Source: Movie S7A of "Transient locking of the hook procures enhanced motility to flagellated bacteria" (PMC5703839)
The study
The authors film fluorescently labelled flagellar filaments of bacteria swimming in restrictive media (soft agar and a lyotropic liquid crystal, about 12 wt% DSCG) to learn how bacteria change swimming direction when the motor switches its rotation.

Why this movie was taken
It belongs to the liquid-crystal recordings, in which cells are confined to movement along one axis so that the filament is easier to follow. The text indicates Salmonella strain EM800, which has a normal motor but only one flagellum. A cysteine in the filament protein FliC is labelled with Alexa Fluor 546 or 488 (which one is not stated here); the filament appears green. The cell body is not stated to be labelled. Normal (left-handed) filaments indicate counterclockwise motor rotation; curly or semi-coiled (right-handed) ones indicate clockwise. The small circular arrow at top left probably marks rotation direction, but this is not explained. Single panel, fluorescence, 100x objective, about 0.03 s per frame; printed clock 0.00 to 4.83 s. No scale given.

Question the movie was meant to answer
How do the filament's shape, position and orientation, and the cell's movement, behave when the motor changes its direction of rotation?

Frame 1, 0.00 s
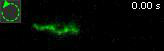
The system is a single Salmonella flagellum, a rotary motor in the cell envelope joined through a flexible hook to a long helical filament of FliC subunits. Ion flow drives the motor, and the chemotaxis regulator CheY-P biases it toward clockwise rotation. In other work, a left-handed normal filament turned counterclockwise pushes the cell from behind, whereas clockwise torque can convert FliC packing to right-handed semi-coiled or curly forms. Peritrichous cells usually tumble when some motors switch and the bundle loosens. EM800 has only one filament, so there is no bundle to loosen, and the liquid crystal largely limits travel to one axis. The movie therefore asks whether a switch reshapes or moves the filament, and whether the cell reverses.

At the start, the labelled filament lies extended along one axis and undulates along its length, as expected for a helix seen from the side. One end is slender; toward the other, the signal broadens around a darker gap, perhaps because helical turns are blurred by rotation or because the filament passes beside the unlabelled body. The extended form is compatible with a normal filament, but this projection does not reveal handedness. Motor direction, the cell's position and its travel also remain unresolved in a single frame.

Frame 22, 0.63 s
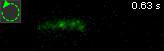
The motor is probably turning the filament counterclockwise, and the helix creeps along the liquid crystal's axis without an obvious change of form. Both filament ends advance gradually, broad end leading, by roughly a tenth of the filament's length. Its overall length hardly changes, so this is translation rather than extension, with no reversal. In the slender trailing half, a bend wave runs toward the free tip at least about six times a second, provided that it turns less than half a turn between exposures. A rotating helix that pushes the cell from behind should send its wave this way.

The bends of the broad leading half change differently: the dip near the middle gives way to an arch by 0.42 s, then the outline flattens. The unlabelled body may lie beside this half, with the filament running along it, rather than entirely ahead of it. The rotation symbol stays the same. Resistance from the medium probably explains the slow advance. The dimmer signal probably reflects defocus or bleaching, not filament loss.

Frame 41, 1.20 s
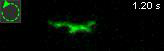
The motor probably keeps turning the filament counterclockwise, and the cell keeps moving the same way along the liquid crystal's axis, now somewhat faster. Both filament ends advance together by about a fifth of the filament's length, roughly double the earlier displacement in similar time. The length hardly changes, the rotation symbol stays the same and there is no pause or reversal, so nothing suggests a switch or a change to a curly or semi-coiled form.

The filament also becomes sharper, and its two halves behave differently. In the slender trailing half, the wave still runs toward the free tip at least about six times a second, while in the leading half an arch over a dark gap stays recognisable from 0.81 to about 1.02 s before flattening into a forked outline by 1.20 s. The leading part therefore does not simply carry the same wave; it may lie beside the body and roll slowly with it, since in other work the body counter-rotates against the filament. A single filament cannot branch, so the forks are probably overlapping turns or positions blended within an exposure.

The recovered brightness corrects my earlier suggestion of bleaching: changing focus or rotational blur fits better.

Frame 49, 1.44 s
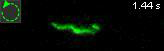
The motor probably still turns counterclockwise and pushes the cell the same way. Both filament ends end up slightly further along the axis, by roughly 5 to 10% of the filament's length, at about the recent average pace. The rotation symbol is unchanged, and neither a reversal nor a sustained shortening marks a switch.

The bends change most in the leading half, probably nearest the motor. A zigzag at 1.23 s gives way to a bright spot beside the main strand by 1.29 s, and by 1.41 to 1.44 s there is a smooth trough with its leading tip turned back like a hook. The trailing part stays slender and gently wavy. A rotating helix would present its turns this way, with parts coming toward the viewer or leaving focus. The filament's base might also be bending around the unlabelled cell body, or beginning a local change in FliC packing, but a curved tip alone cannot separate these.

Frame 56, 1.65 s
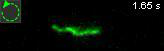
The cell's advance slows markedly, although the motor is probably still turning the filament counterclockwise. Both filament ends finish within about 2% of the filament's length of where they began, a difference no larger than the frame-to-frame scatter. The filament still keeps its extended length and the rotation symbol is unchanged, so this looks like a stall or brief slowing rather than a reversal. The trailing bends keep moving toward the free tip at about the same rate as before, roughly six times a second. A slowed motor is therefore less likely than added resistance, from the liquid crystal or from contact of the unlabelled body with a surface.

The helix still changes its projection: the central trough shifts back and forth along the filament between exposures while the ends hardly move. The hooked leading tip persists to about 1.56 s, then merges into a nearly straight strand by 1.59 s. Its loss weakens the earlier idea of a local FliC packing change and favours a turn of the helix rotating through view.

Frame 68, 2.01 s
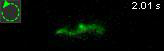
The cell resumes its slow advance in the same direction, so the stall was brief, and the motor is probably still turning counterclockwise. Both filament ends shift gradually by about 8% of the filament's length, slower than the fastest stretch before 1.20 s. The filament stays extended and the rotation symbol is unchanged, so there is no sign of a switch or a conversion to a curly or semi-coiled form.

The leading half changes most. It is a crisp strand until about 1.77 s, then becomes broad, dim and diffuse while the trailing half remains a recognisable wave. Faster rotation or wobble near the presumed motor end could smear it within each exposure, but tilt out of focus would look similar. A spot beside the main strand appears by 1.89 s and brightens by 2.01 s, probably a helical turn seen partly end-on, which stacks more labelled FliC along the line of sight. Handedness remains unresolved.

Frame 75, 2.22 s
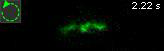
The motor is probably still turning counterclockwise, with the filament's bends now changing in a way that fits rotation particularly well. The bright spot stays at nearly the same place along the axis but crosses from one edge of the filament to the other by 2.22 s. In the trailing half, a trough becomes an arch after a flatter stage. A helix ending about half a turn out of phase would do this, although whole turns could be missed between exposures, so the true speed remains unknown.

The cell advances little: the leading end shifts by only a few percent of the filament's length, close to the scatter, and the trailing end's larger shift is uncertain because it fades. Length is nearly preserved and the rotation symbol unchanged, so no switch is evident.

The leading half sharpens while the trailing half dims. This opposite pattern makes tilt through focus likelier than my earlier idea of faster rotation near the motor.

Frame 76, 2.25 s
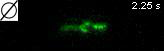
The motor has probably just left its steady counterclockwise rotation: the rotation symbol, constant until now, becomes a slashed circle. The symbol need not mean that the motor stands still. In a companion recording in the same study it covers a whole change of filament shape between counterclockwise and clockwise arrows, so it probably marks a stretch in which the authors could not assign a direction. In other work, CheY-P binding flips the rotor in about 20 ms on average (PMC3359969), so one 0.03 s step could contain the whole event.

The filament itself does not yet prove a switch. Its ends stay within the usual scatter and its length is kept, so the cell has neither reversed nor visibly coiled its filament. Yet the trailing half goes from wavy to nearly straight, and the middle resolves into strands around a dark gap, so the filament still turned or flexed between exposures. The gap could be a normal helical turn, as seen earlier, or the first local change in FliC packing as torque reverses; only its persistence or spread would favour the latter.

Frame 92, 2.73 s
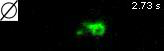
The filament is now changing shape, probably because the motor is switching to clockwise and the reversed torque is converting FliC packing. Its leading end bulges by 2.40 s, opens into a loop by 2.49 s and forms a clear ring by 2.58 to 2.64 s. The trailing strand meanwhile draws in, cutting the overall length by about a third by 2.73 s. The leading end makes no sustained advance, so the cell has stalled but not yet reversed.

In other work, conversion starts near the motor and spreads outward, which fits if the motor lies at the leading end. The ring is wider than the earlier helix, favouring semi-coiled (or coiled) over narrower curly turns, although handedness remains invisible. Tilt toward the viewer would also shorten and brighten the filament, and may contribute.

The dark gap at 2.25 s did not persist in place, so it was probably an ordinary turn. The separate spot beside the strand probably belongs to the filament, joined through an out-of-focus stretch.

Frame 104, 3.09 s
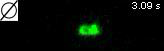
The filament is probably finishing its conversion to a compact, wide-turned form as clockwise torque spreads the new FliC packing toward the free tip. The trailing strand is drawn into the ring by 2.85 s. From 2.97 s the coil lengthens back along the axis, and at least two turns appear around separate dark gaps by 3.03 s. Such wide, closely stacked turns fit a semi-coiled or coiled helix better than a curly one, although handedness is still unresolved. Because several turns persist, tilt alone is now a weaker explanation.

The separate spot holds its place, fades, and is no longer separate by 3.09 s, when the coil reaches it. This supports its being the filament's distal part, though unrelated material remains possible.

The leading edge retreats by roughly a quarter of the coil's present length. This may be the start of reversal, but rearranging turns could do the same while the unlabelled body stays still. The authors' slashed symbol persists, so steady clockwise rotation is not yet marked.

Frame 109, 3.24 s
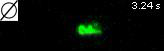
The filament stays in its compact, wide-turned form and probably keeps rearranging or turning almost in place, so the cell has not yet begun a clear reversal. Both ends hold nearly the same position until 3.21 s. Neither retreats further along the axis, so the earlier retreat of the leading edge now looks more like rearranging turns than the start of reverse travel.

The turns change projection quickly: one end swells and tilts off the axis at 3.12 s, a dark gap is clear again at 3.18 s, and by 3.24 s two crests stand beside a short, thin strand. Clockwise rotation of a semi-coiled or coiled helix could do this, but so could wobble on the flexible hook, and the filament might also be wrapped around the unlabelled body. The strand may be a distal segment coming into focus or loosening from the coil, but one exposure cannot establish re-extension. The authors' slashed symbol persists, and handedness remains unresolved.

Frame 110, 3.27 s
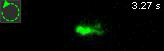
The motor has probably begun turning steadily counterclockwise again. In this single 0.03 s step the authors' slashed symbol gives way to the same circular arrow that marked the first run. The filament has not yet returned to its long, gentle wave: it is still compact and densely packed, as expected if FliC repacking takes longer than the motor's own switch.

The two crests merge into one dense mass on the side where the free tip lay before, and the thin strand toward the former leading end becomes fainter and splits into two diffuse branches. Turns sweeping around within one exposure would blur this way, which fits renewed rotation, although tilt or defocus could do the same. The branches are probably two sides of a helical turn. The filament's ends spread slightly apart rather than shifting together, so this is not yet travel; it could be the first step of uncoiling, but one exposure is too little to show that.

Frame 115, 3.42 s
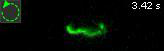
The filament is uncoiling back into an extended wave, as the motor turns counterclockwise and the FliC packing probably returns toward the normal form. The dense mass first narrows, then draws out from about 3.33 s, and by 3.42 s it is a slender strand with clear bends and upturned ends. Its overall length grows by nearly half. The dense end moves outward most and the opposite end only a little, so this is mainly extension, with no clear cell travel yet.

The filament lengthens toward the side where its free tip lay before the switch, so it is being laid out behind the cell again rather than ahead of it. The first switch has therefore not carried it past the unlabelled body. The whole change takes about 0.15 s; in other work, conversion between left- and right-handed filaments after a switch can take less than 0.1 s (PMC7522084). Tilt back into the focal plane could also lengthen and sharpen the image, and handedness itself is not visible. Renewed travel in the original direction would support this reading.

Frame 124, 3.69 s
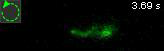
The cell has begun travelling again, and in its original direction: the interruption ended without a reversal. Until 3.54 s the slender end stays put while the diffuse end edges outward, completing the extension. Both ends then advance together by about a tenth of the filament's length by 3.69 s, roughly twice as fast as in the first run, with the broad, diffuse end leading and the slender free tip trailing as before.

The slender part alternates between trough and arch, and its bends move toward the free tip at about nine per second. A rotating helix that pushes should send its wave away from the body like this, and with the unchanged counterclockwise arrow this implies a left-handed, normal filament, although handedness is not seen directly. The compact stage therefore reshaped the filament and interrupted thrust, but the filament came back out on the same side of the unlabelled body. Rotation, tilt or defocus probably blurs the leading end.

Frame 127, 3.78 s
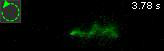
The motor probably keeps turning the extended filament counterclockwise, but the cell makes no clear headway in this 0.09 s. The slender tip stays within the usual scatter, while the bright spot near the leading end edges forward only slightly before dispersing at 3.78 s. The length is kept and the circular arrow is unchanged, so a brief slowing against the liquid crystal is likelier than another switch.

In the trailing part, a bend rises at 3.72 s and its crest seems to move toward the free tip through 3.78 s. A wave running rearward from the motor is what a pushing helix should produce, which modestly supports counterclockwise thrust. The next crest hardly moves, however, and sparse sampling could disguise the true direction. Repeated bends at 3.75 s look more like an extended helix than the earlier coil, although handedness remains unresolved. The leading end's diffuseness probably reflects rotation or tilt through focus.

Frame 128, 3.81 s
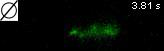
The motor has probably left steady counterclockwise rotation again, since the circular arrow gives way to the authors' slashed symbol within one 0.03 s step. This is the second such marking, and it follows about 0.54 s of the arrow, compared with at least 2.25 s before the first, when the cell was already running as the recording began. Intervals this uneven are expected if CheY-P binding makes switching a matter of chance, although two cannot establish it.

The filament has not yet converted: both ends stay within the usual scatter, its length is kept, and no ring or loop has formed. The cell shows no reversal either. The bends that were distinct at 3.78 s now merge into a diffuse band, while the free tip remains compact and in place. A filament held still should look sharper, so it is probably still turning, flexing or wobbling on its hook within the exposure, though defocus could also hide the bends. After the first slashed symbol, the shape change took over 0.1 s to become visible, so its absence here does not argue against a switch.

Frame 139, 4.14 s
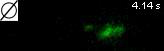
The filament is converting to a compact form again, probably because the motor has switched to clockwise and reversed torque is repacking FliC. Signal concentrates at the leading end from 3.87 s and swells into a broad mass by 3.96 s, while the free tip draws in mainly between 3.87 and 4.02 s. This cuts the overall length by about a third. The change again builds at the leading, presumed motor end, the same side as in the first switch, as expected if the filament had stayed on its original side of the body. Tilt could add to the shortening, but no clear ring appears this time.

A spot separates beside the trailing strand from 3.93 s and stands apart by 4.14 s, perhaps a part of the filament joined through an out-of-focus stretch. Its recurrence during a second conversion makes unrelated debris less likely.

The two switches now differ. In the first, the compact mass drifted back toward the side of the free tip; here it is displaced the other way, and its leading edge moves outward by about a tenth of the extended length after 3.96 s. The filament may be moving past the unlabelled body, although residual cell movement could add to this. The slashed symbol persists.

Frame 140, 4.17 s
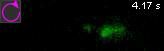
The motor has probably begun steady rotation again, this time clockwise. The authors' slashed symbol, present for about 0.36 s, gives way to a circular arrow that points the opposite way from the one in both earlier runs, and so marks clockwise rotation. The filament agrees with that reading so far: it keeps the compact form reached during the second conversion, with no sign of the extended wave. Its shape alone could not settle the direction, because at the previous restart the filament also looked compact for one exposure although the motor was marked counterclockwise.

The cell does not visibly travel, since both ends of the compact filament stay within the usual scatter. The part at the presumed motor end becomes fainter and more diffuse, which could be turns sweeping through the exposure, although defocus would look similar. The spot remains separate on the former trailing side. A right-handed filament turned clockwise also sends its wave away from the body in other work (PMC7522084), so the filament could now push the cell the other way if it extends on this side.

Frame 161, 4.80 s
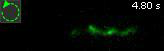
The motor has switched from clockwise back to counterclockwise, by the authors' arrow, and the cell reverses for the first time, against the course it had held since the start. The clockwise arrow lasts only about 0.18 s, to 4.32 s. The filament already lengthens under it, growing by about half, and keeps extending after the arrow changes at 4.35 s until an extended wave has replaced the compact mass by about 4.41 s. Clockwise torque, not only its release, therefore accompanies the unfolding.

The filament lengthens toward the side that led both earlier runs, so its free tip has probably passed to the other side of the unlabelled body. The strand then shifts back by about a sixth of its length between 4.59 and 4.80 s, with the slender end trailing. Its bends run toward the new free tip at about eleven per second, with a spacing close to that of the first run. This fits a normal helix pushing again from the opposite side rather than pulling, although handedness remains unseen. In other work, E. coli filaments also reverse a cell's direction this way without turning its body (PMC7522084).

The detached spot now leads and shifts with the filament, so it may belong to a segment near the motor.

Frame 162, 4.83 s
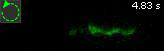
The motor probably keeps turning the extended filament counterclockwise as the movie ends, with no new switch. The circular arrow is unchanged and the row of bends persists, as expected for a normal helix. The leading spot edges slightly further along the reversed course, but the main strand's ends stay within the usual scatter, so this single step adds little evidence of travel. The bright spot mid-filament spreads into a smoother trough and the leading part broadens, which fits a helix turning through view, although flexing or defocus could contribute.

Over the whole recording, the filament twice became compact around a marked interruption of counterclockwise rotation, with different outcomes. After the first it extended again on its original side and the cell kept its course; after the second, which included a clockwise arrow, it extended on the opposite side and the cell reversed. Torque-driven FliC repacking, with the filament changing sides of the body only the second time, would explain this. In all three runs the bends travel toward the free tip, so the filament probably pushes each time. Handedness and the unlabelled body remain unseen.

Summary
A single flagellar motor turns a helical FliC filament, and its torque can repack FliC into other helical forms. From 0.00 to 2.22 s the extended filament probably turned counterclockwise and pushed the cell, broad end leading, by about 0.6 of the filament's length. Bends in the slender trailing half ran toward the free tip about six to nine times a second, even when the advance slowed at 1.44–1.65 s. The authors marked an interruption at 2.25–3.24 s, when the filament rearranged through a ring into a compact coil that drifted back toward the side of its free tip. From 3.27 s, under a counterclockwise arrow, it re-extended on that side, and by 3.69 s the cell was travelling in its original direction.

A second interruption (3.81–4.14 s) brought another compact form, which this time was displaced toward the leading side. During a brief clockwise arrow (4.17–4.32 s) the filament began extending on that side, and under the next counterclockwise arrow it became a long wave again by about 4.41 s. Between about 4.59 and 4.80 s the cell moved opposite to its original course. The filament had probably passed to the body's other side.

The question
Partly. Around each interruption the filament changes from a long wave to a compact form and back, which fits torque-driven FliC repacking. The outcomes differ: after the first, the filament returns to its original side and the cell resumes its course; after the second, the slender tip lies on the opposite side (4.83 s) and the strand shifts backward by about a sixth of its length. Reversal therefore accompanies repositioning of the filament, not every interruption. In all three runs the bends travel toward the free tip with similar spacing, as a pushing helix should, so a filament that pulls the cell is unlikely. Handedness and the body are not directly visible, the wave's rate and direction assume less than half a turn between exposures, and the final reversal is short.

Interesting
1. Only the second interruption, the one with a clockwise arrow, preceded reversal. Clockwise torque might be needed to carry the filament past the body, but it is probably not sufficient: in a companion liquid-crystal recording, the filament re-extends on its original side under a clockwise arrow. How far the coil has moved along the body when it unwinds may decide. Low confidence, with few events; labelling the body and scoring many switches would test this.

2. The filament became compact while the slashed symbol showed, for about 1 s and then 0.36 s. In the companion recording the slash likewise covers the whole shape change between opposite arrows, so it more likely means that direction was not assigned than that the motor had stopped. The motor may have been turning clockwise unrecognised, or the medium may have reshaped a relaxing filament. Faster imaging with a bead on the hook, compared with non-switching mutants, could separate these.

3. The travelling wave is clear only in the slender trailing half; the broad leading half changes more slowly. The filament may run beside the body there. At 4.83 s a detached spot leads the main strand across a dark gap, which might hold the body with a filament segment at its far side; an out-of-focus stretch or unrelated material is possible. Low confidence. A membrane dye and three-dimensional imaging would show where the filament is attached.

